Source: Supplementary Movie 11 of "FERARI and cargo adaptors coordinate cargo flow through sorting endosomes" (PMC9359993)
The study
The authors film endosomes in living C. elegans intestine and in human cells, and test what FERARI, a multi-subunit tethering complex, and cargo adaptors do in traffic through SNX1-positive sorting endosomes.

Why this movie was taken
It looks at vesicles carrying Rab10, a GTPase involved in recycling to the basal-lateral membrane. Young adult worms, immobilised with levamisole, express GFP-Rab10 (green) and mCherry-SNX1 (red; sorting compartment) in the intestine; yellow or orange means overlap. The file joins small cropped clips: three from wild-type (mock) worms and one from ehd1(RNAi) worms, in which the FERARI subunit EHD1 is knocked down; each is said to be repeated 3 times. The listed order puts wild type first, but the clip order in the file is unconfirmed. Arrows mark vesicles the authors chose. The paper notes that nuclei can have high mCherry-SNX1 signal. Airyscan imaging, single plane, about 0.5 to 1 s per frame; drift and bleaching corrected, contrast raised, so background is noisy. No clock or scale bar is visible in the two frames checked.

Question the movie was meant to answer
How do Rab10 vesicles behave relative to SNX1 compartments over time, and does this differ when EHD1 is knocked down?

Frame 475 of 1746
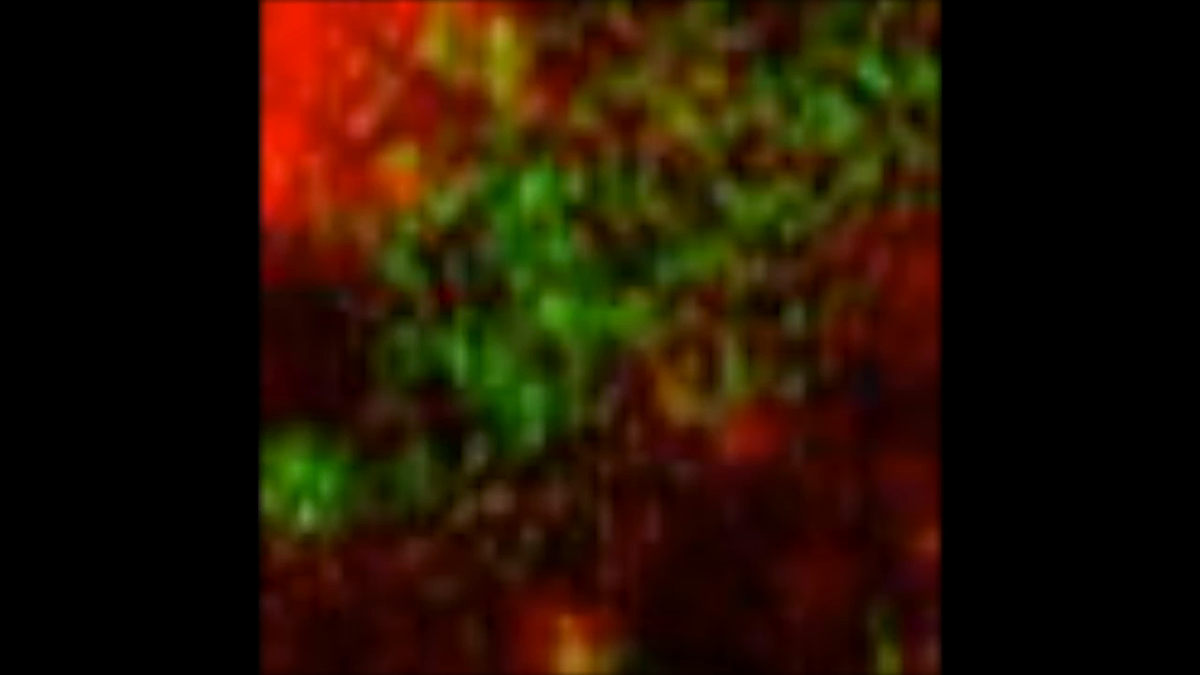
The intestinal cell returns internalised membrane proteins to its surface through sorting endosomes. SNX1, a membrane-bending sorting nexin, marks these compartments, while the GTPase Rab10 marks carriers that help recycle cargo to the basal-lateral membrane. In earlier work, FERARI was proposed to combine tethering and SNARE-dependent fusion, through Rab11FIP5, Rabenosyn-5 and VPS45, with membrane pinching by the ATPase EHD1. A Rab10 vesicle might therefore dock on an SNX1 compartment, exchange cargo briefly and leave again. If EHD1 mainly pinches, its knockdown should prolong contacts; if it also helps tether, contacts should shorten.

The first wild-type worm has already shown such a visit. A Rab10 vesicle came up to a strongly mixed sorting compartment, overlapped its edge, then sat as a compact spot on its border. After about eight displayed images (roughly 4-8 s if each is one exposure) it pulled two to three vesicle widths away and faded, while the compartment stayed. That fits brief docking and release better than full fusion, and the clip's replays are one event.

The second wild-type worm now begins. Rab10 fills its cytoplasm as small puncta and clumps, most with little SNX1. A very strong, even SNX1 region runs out of the crop and is probably a nucleus, though a large sorting compartment is possible. A small mixed structure at its edge and a weaker SNX1 patch farther off are candidate contact sites.

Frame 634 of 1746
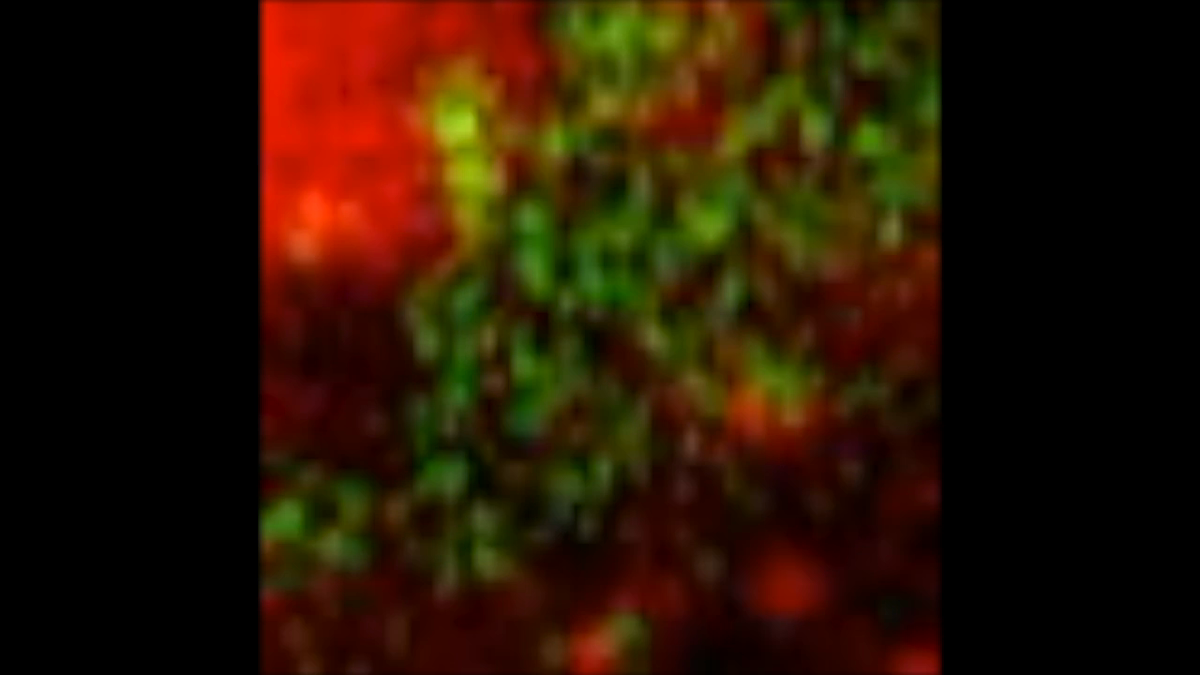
The wild-type cell sends one Rab10 carrier to a weak SNX1 patch, releases it, and moves it on to the edge of the strong SNX1 region. The carrier gathers as a compact body some distance off, crosses to the patch and stays against it for about ten consecutive images (roughly 5-10 s if each is one exposure). During the closest contact it dims and its SNX1 share nearly doubles; it then lifts off as an almost SNX1-free vesicle while the patch remains. That fits docking with limited exchange and release of an intact carrier, though overlap in one plane can also raise the apparent share.

The carrier lingers nearby, then loosens and moves toward the strong region in steps no longer than about its own width, so it need not have left the plane. At the border it joins Rab10 membrane already there, and the two become one brighter, compact structure. This stays much longer than the first contact, bends briefly into a hook, dims, and is now an elongated, two-part structure with more SNX1 overlap. It could be docking, stretching or dividing, but if the region is a nucleus, that overlap need not mean sorting contact. Motor transport would explain the directed move, but nothing here reports it.

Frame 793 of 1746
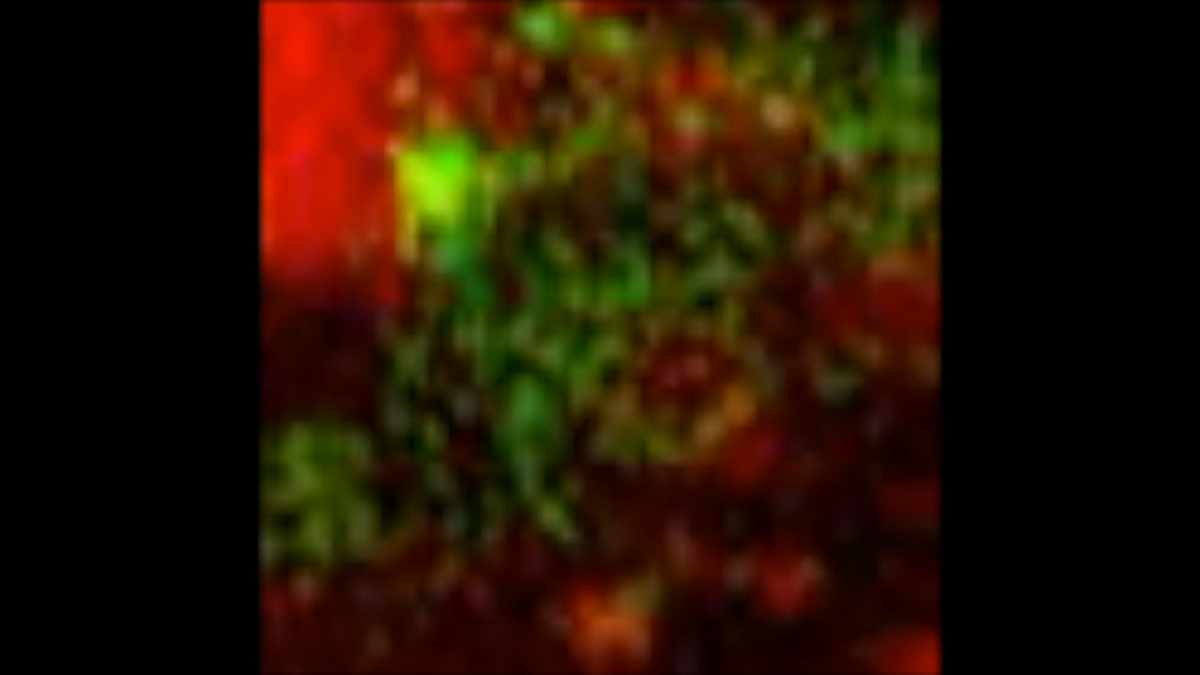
The wild-type cell shows the same carrier's visit again, because the clip has restarted, so it must not count as a second event. Before the restart, Rab10 at the border of the strong SNX1 region thins from its mixed, compact form to a loose cluster, so that association ends or leaves the plane while the weak SNX1 patch is still present.

In the replay, the compact Rab10 vesicle again arrives at the patch, takes on a modest SNX1 share, sheds it and lifts off, leaving the patch behind. This fits docking or a very short exchange better than lasting fusion with full mixing. The vesicle then travels across to the strong region's border, where some Rab10 membrane has already collected; the two merge into the compact structure seen now, with partial SNX1 overlap. Both contributions matter: the brightening there comes from arrival of the released carrier as well as local membrane. One carrier therefore seems able to leave one site and settle at another within seconds, although a nuclear identity for that region would make the second stop incidental. Because EHD1 is present here, this cannot show whether release needs it.

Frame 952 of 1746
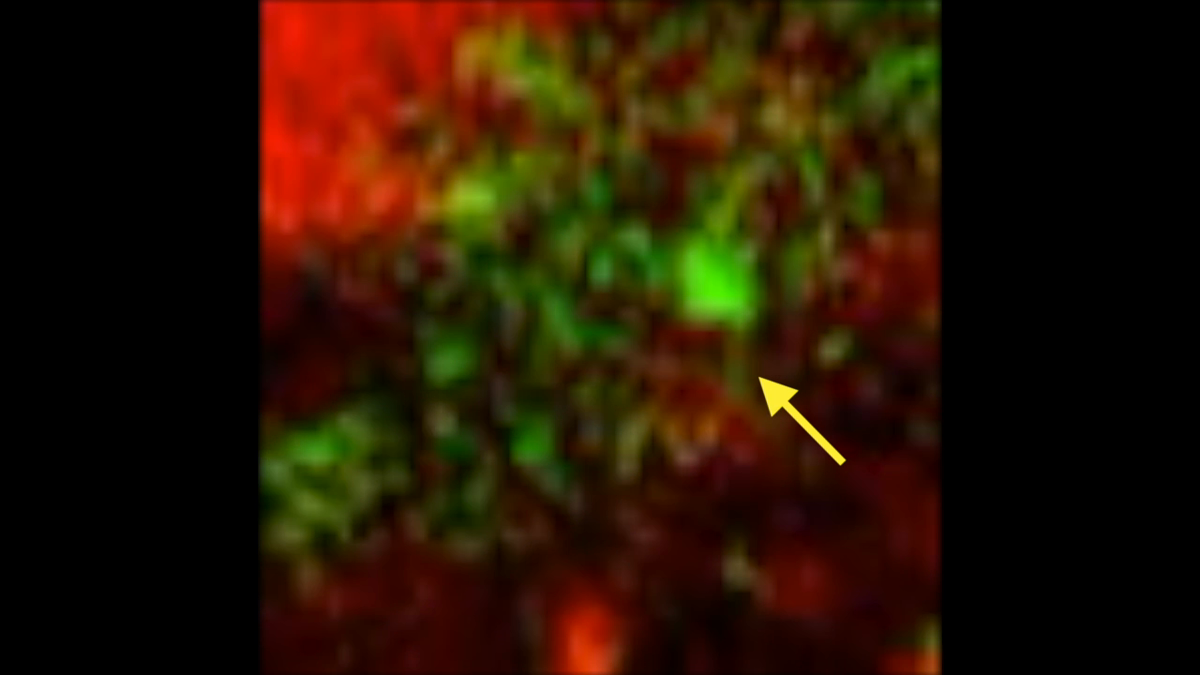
The wild-type cell first loses the compact Rab10 structure at the strong SNX1 region's border, then the clip restarts and brings the carrier to the weak SNX1 patch again. Before the restart, the border structure dims, splits into two linked, more mixed parts, re-forms briefly and finally loosens into a diffuse cluster. The patch persists throughout with no bright Rab10 vesicle attached, so the SNX1 compartment outlasts its visitor.

In the replay, Rab10 condenses into a compact body away from the patch, crosses to it and shows mixed signal at the junction. The vesicle next lies farther off, bright and almost free of SNX1 again, while the patch stays behind; the authors' arrow marks this site. Continuous approach, contact and separation favour docking with limited exchange over full fusion, and make two unrelated vesicles crossing the plane unlikely, though one vesicle rolling past could still look similar. EHD1 could pinch to end such a contact in this wild-type cell, but no signal here reports its activity. It remains one event, replayed.

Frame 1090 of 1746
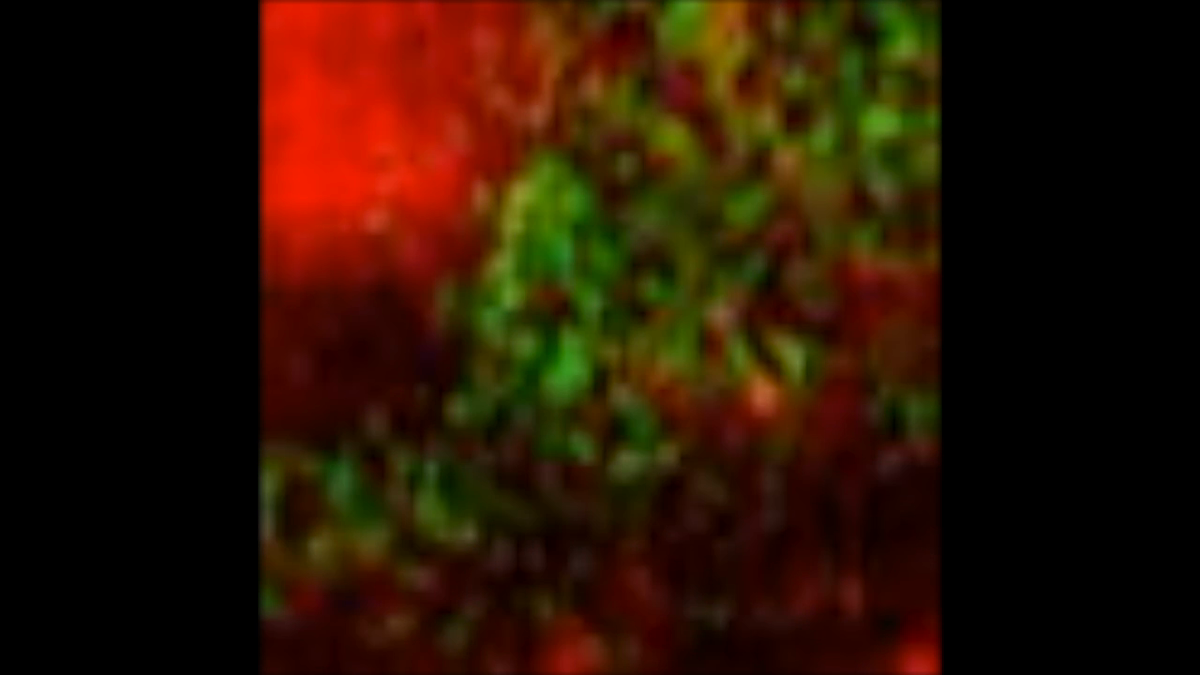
The wild-type cell moves the released Rab10 carrier from the weak SNX1 patch to the border of the strong SNX1 region, then reshapes or breaks it up there. The carrier loosens, crosses the gap over a few images and merges with Rab10 membrane already at the border just as that spot brightens, so the transfer is seen rather than inferred from timing.

The compact cluster becomes a hook, suggesting a bent tubule or several clustered vesicles. It then dims into two linked pieces, with SNX1 overlap strongest in the part lying over the region, brightens again more weakly, and finally only a loose Rab10 cluster lies alongside. This second association lasts several times longer than the patch contact. RAB-10 acts upstream of the worm EHD protein RME-1 in basolateral recycling (PMC4894640), so tubule fission is plausible; vesicles drifting apart or out of the plane could look the same. The region's even, unchanging SNX1 signal favours a nucleus, in which case the carrier is merely parked beside it and the overlap is incidental.

The weak SNX1 patch persists without a compact Rab10 vesicle, again outlasting its visitor. The interval is an exact replay of the earlier sequence.

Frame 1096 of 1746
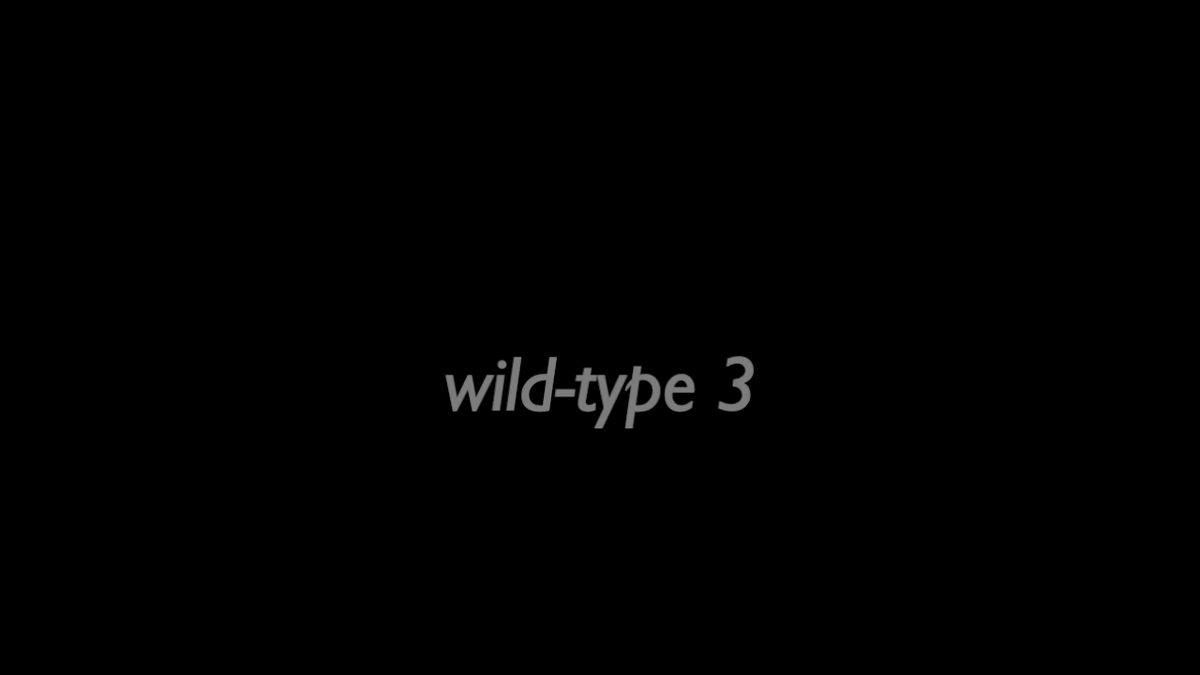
No cell is in view here; the title card announces a third wild-type worm, so EHD1 should be present in the coming clip too.

In the wild-type cell just shown, the brief meeting at the weak SNX1 patch, with little mixing and the patch outlasting its visitor, shows how a Rab10 carrier can behave while FERARI is intact. The first wild-type cell gave a similar visit to a larger, mixed compartment. Both fit docking, limited exchange and EHD1-assisted release, but neither shows that EHD1 did the releasing, and the replays still amount to one event per cell. The break-up at the strong region's border also happened with EHD1 available, though fission remains a guess.

The coming clip can test whether another wild-type cell repeats this brief contact; EHD1's role needs the knockdown.

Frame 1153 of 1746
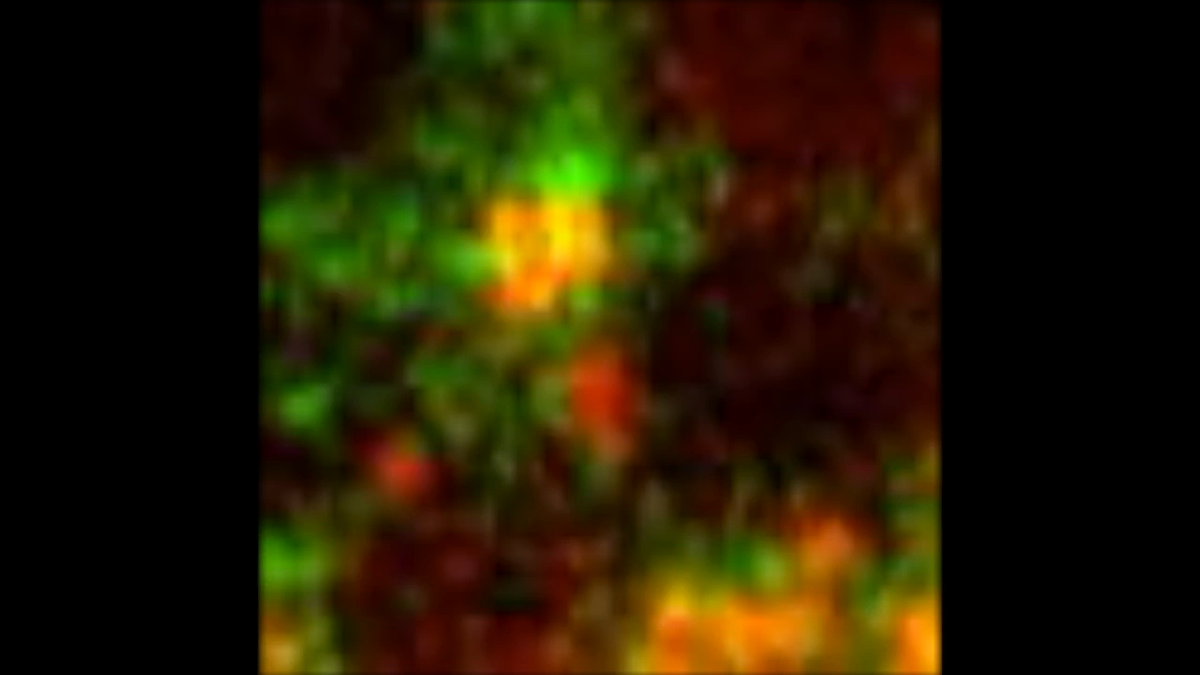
This third wild-type intestinal cell, with FERARI presumably intact, holds Rab10 membrane directly against a sorting compartment, and the two appear more intermixed than at the weak SNX1 patch of the previous cell. Rab10 and SNX1 overlap across a lobed body, while a compact spot almost free of SNX1 caps one side and a fainter Rab10 clump touches another. The cap could be a carrier docking before exchange, or a recycling domain from which SNX1 is excluded as it buds; a single moment cannot give the direction. The overlap could mean shared membrane, or just several small vesicles packed below the resolution.

Nearby SNX1 bodies carry little Rab10, so SNX1 compartments probably differ in how far they are engaged in this recycling route at any one time. Larger double-positive clusters lie farther off, though autofluorescent gut granules could add to such signal. Whether the cap leaves intact, as the earlier vesicle seemed to, or merges is what this clip can now test.

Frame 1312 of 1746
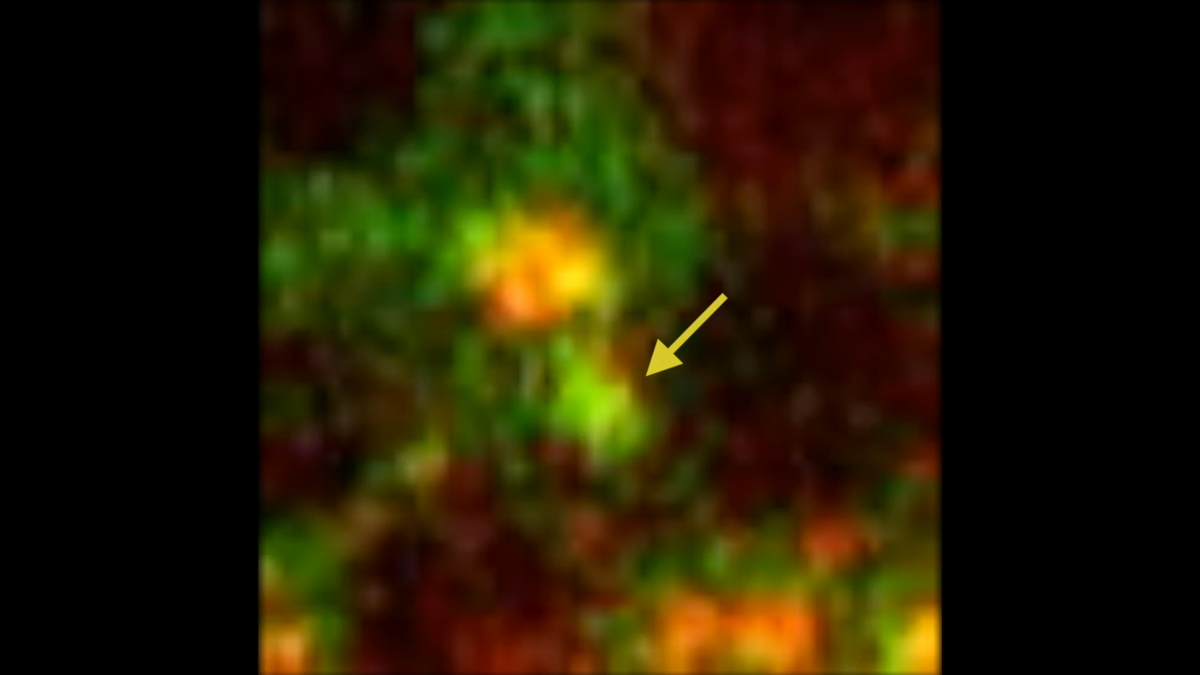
This wild-type cell moves one Rab10 carrier from the large mixed compartment to the small SNX1 body beside it, and the carrier probably leaves again after partial exchange. The SNX1-poor cap slides round the large compartment's edge without taking up SNX1, crosses the gap and overlaps the small body. It passes to that body's far side with a mixed junction, then the two form one structure in which the carrier's SNX1 share is about twice what it was before contact. After roughly 15 consecutive images (about 7-15 s if each is one exposure) the carrier begins to lose SNX1 and shifts back under the large compartment, becoming almost SNX1-free before it broadens and fades.

That order fits docking, limited mixing and release. However, the small SNX1 body fades while Rab10 is there and does not outlast its visitor, so it may have been consumed, lost its SNX1 coat or left the plane; maturation of the body into a Rab10 carrier is also possible. The same carrier touched two SNX1 membranes and mixed visibly with only one, so contact alone does not bring exchange. The clip then restarts: the small body stands alone again, the carrier is back beside the large compartment, and the contact is re-forming.

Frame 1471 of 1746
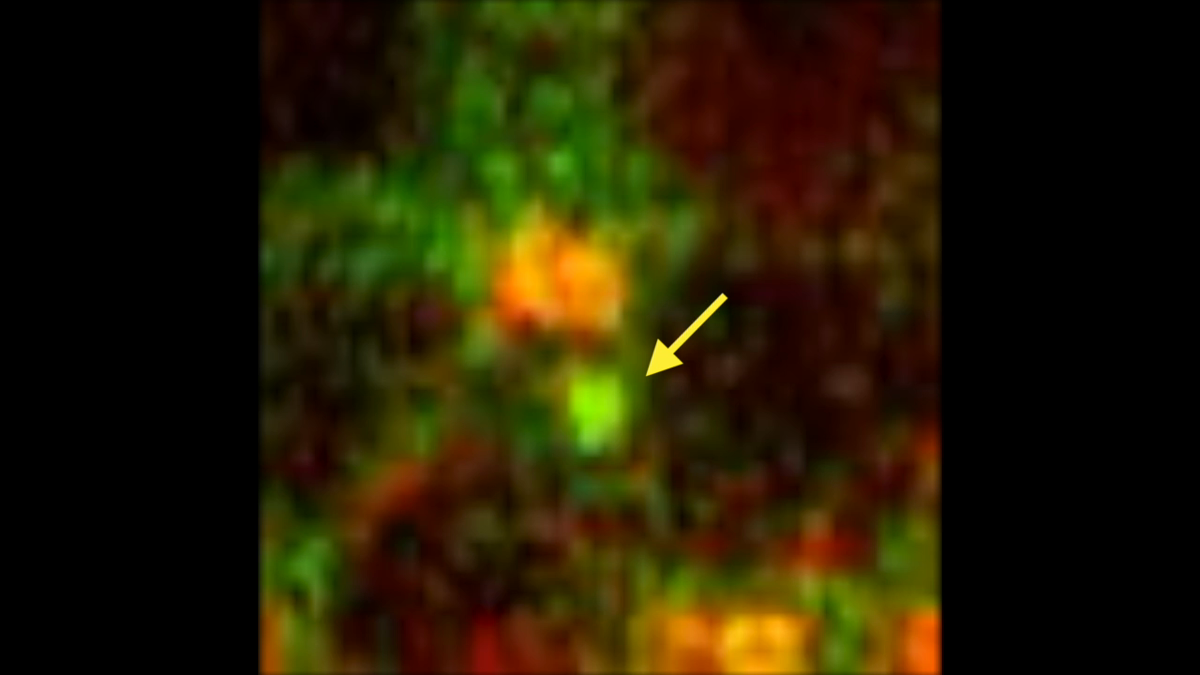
The wild-type cell finishes the Rab10 encounter with the small SNX1 body, then the clip restarts and repeats its first half. Rab10 and SNX1 first share one elongated structure, with SNX1 concentrated at one end. Rab10 then compacts, loses most of its SNX1 beside the large sorting compartment and becomes a weaker, flattened patch under it, leaving only faint mixed signal at the contact site. That fits separation after limited exchange, although the missing SNX1 body leaves maturation or coat loss open.

In the replay, the bright vesicle rides along the edge of the large compartment while the small SNX1 body stands alone; it then crosses to that body and ends on its far side. Now one compact Rab10 structure carries some SNX1, and the separate body is no longer distinct. Docking followed by partial fusion could do this, as could overlap along the viewing axis. The large compartment keeps a similar mix of Rab10 and SNX1, and the carrier stayed SNX1-poor while touching it, so no exchange there is evident; the final fading beneath it leaves a late merger possible. EHD1's role still needs the knockdown.

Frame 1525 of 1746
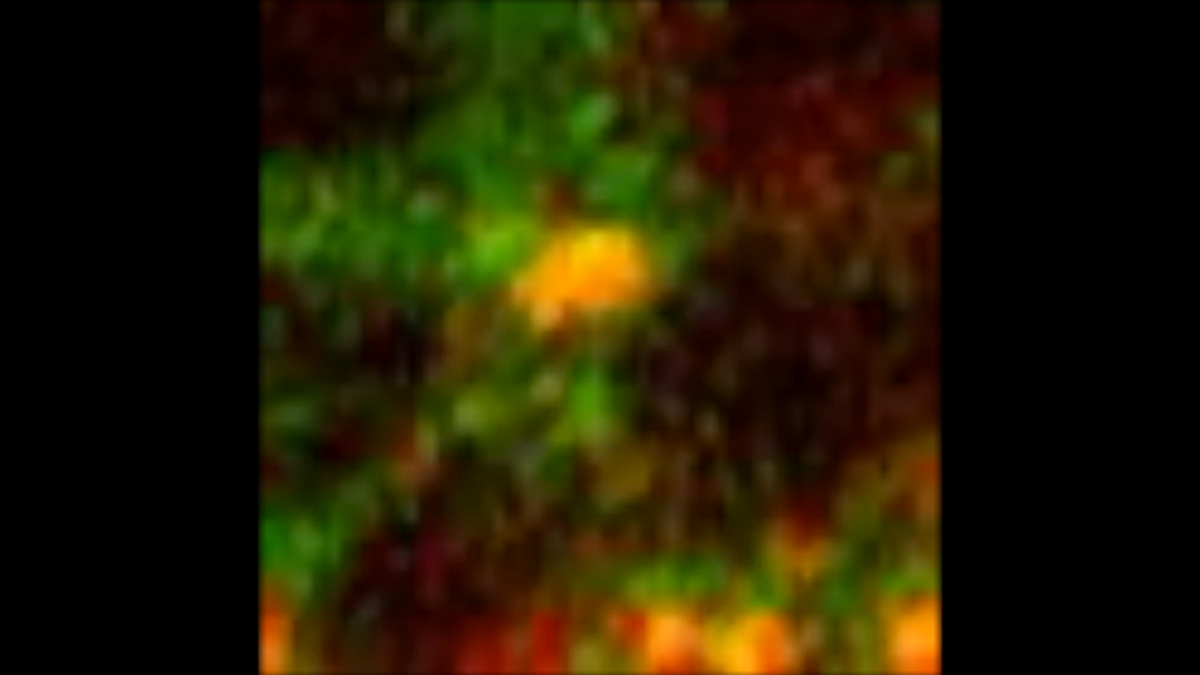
The cell's Rab10 carrier sheds the SNX1 it had gained and pulls away from the contact site, which fits release after partial exchange better than complete fusion. The arrowed vesicle is bright with slight SNX1, then becomes almost purely Rab10 as it shifts toward the large sorting compartment. It then broadens, flattens against that side and fades to faint fragments. Only weak mixed signal remains where the small SNX1 body had been, so the body may have been partly consumed, lost its SNX1 coat or left the plane. This is the earlier ending replayed, not a second event.

The large compartment also changes: Rab10 concentrates in the lobe away from the carrier, then stands out for a few images as an SNX1-poor bulge at the edge before weakening. Rab10 membrane could be segregating and budding there, perhaps with EHD1 pinching, or a separate vesicle could be docking and leaving; the change is small against the flickering Rab10 around it. The compartment remains mixed, so neither process emptied it of Rab10.

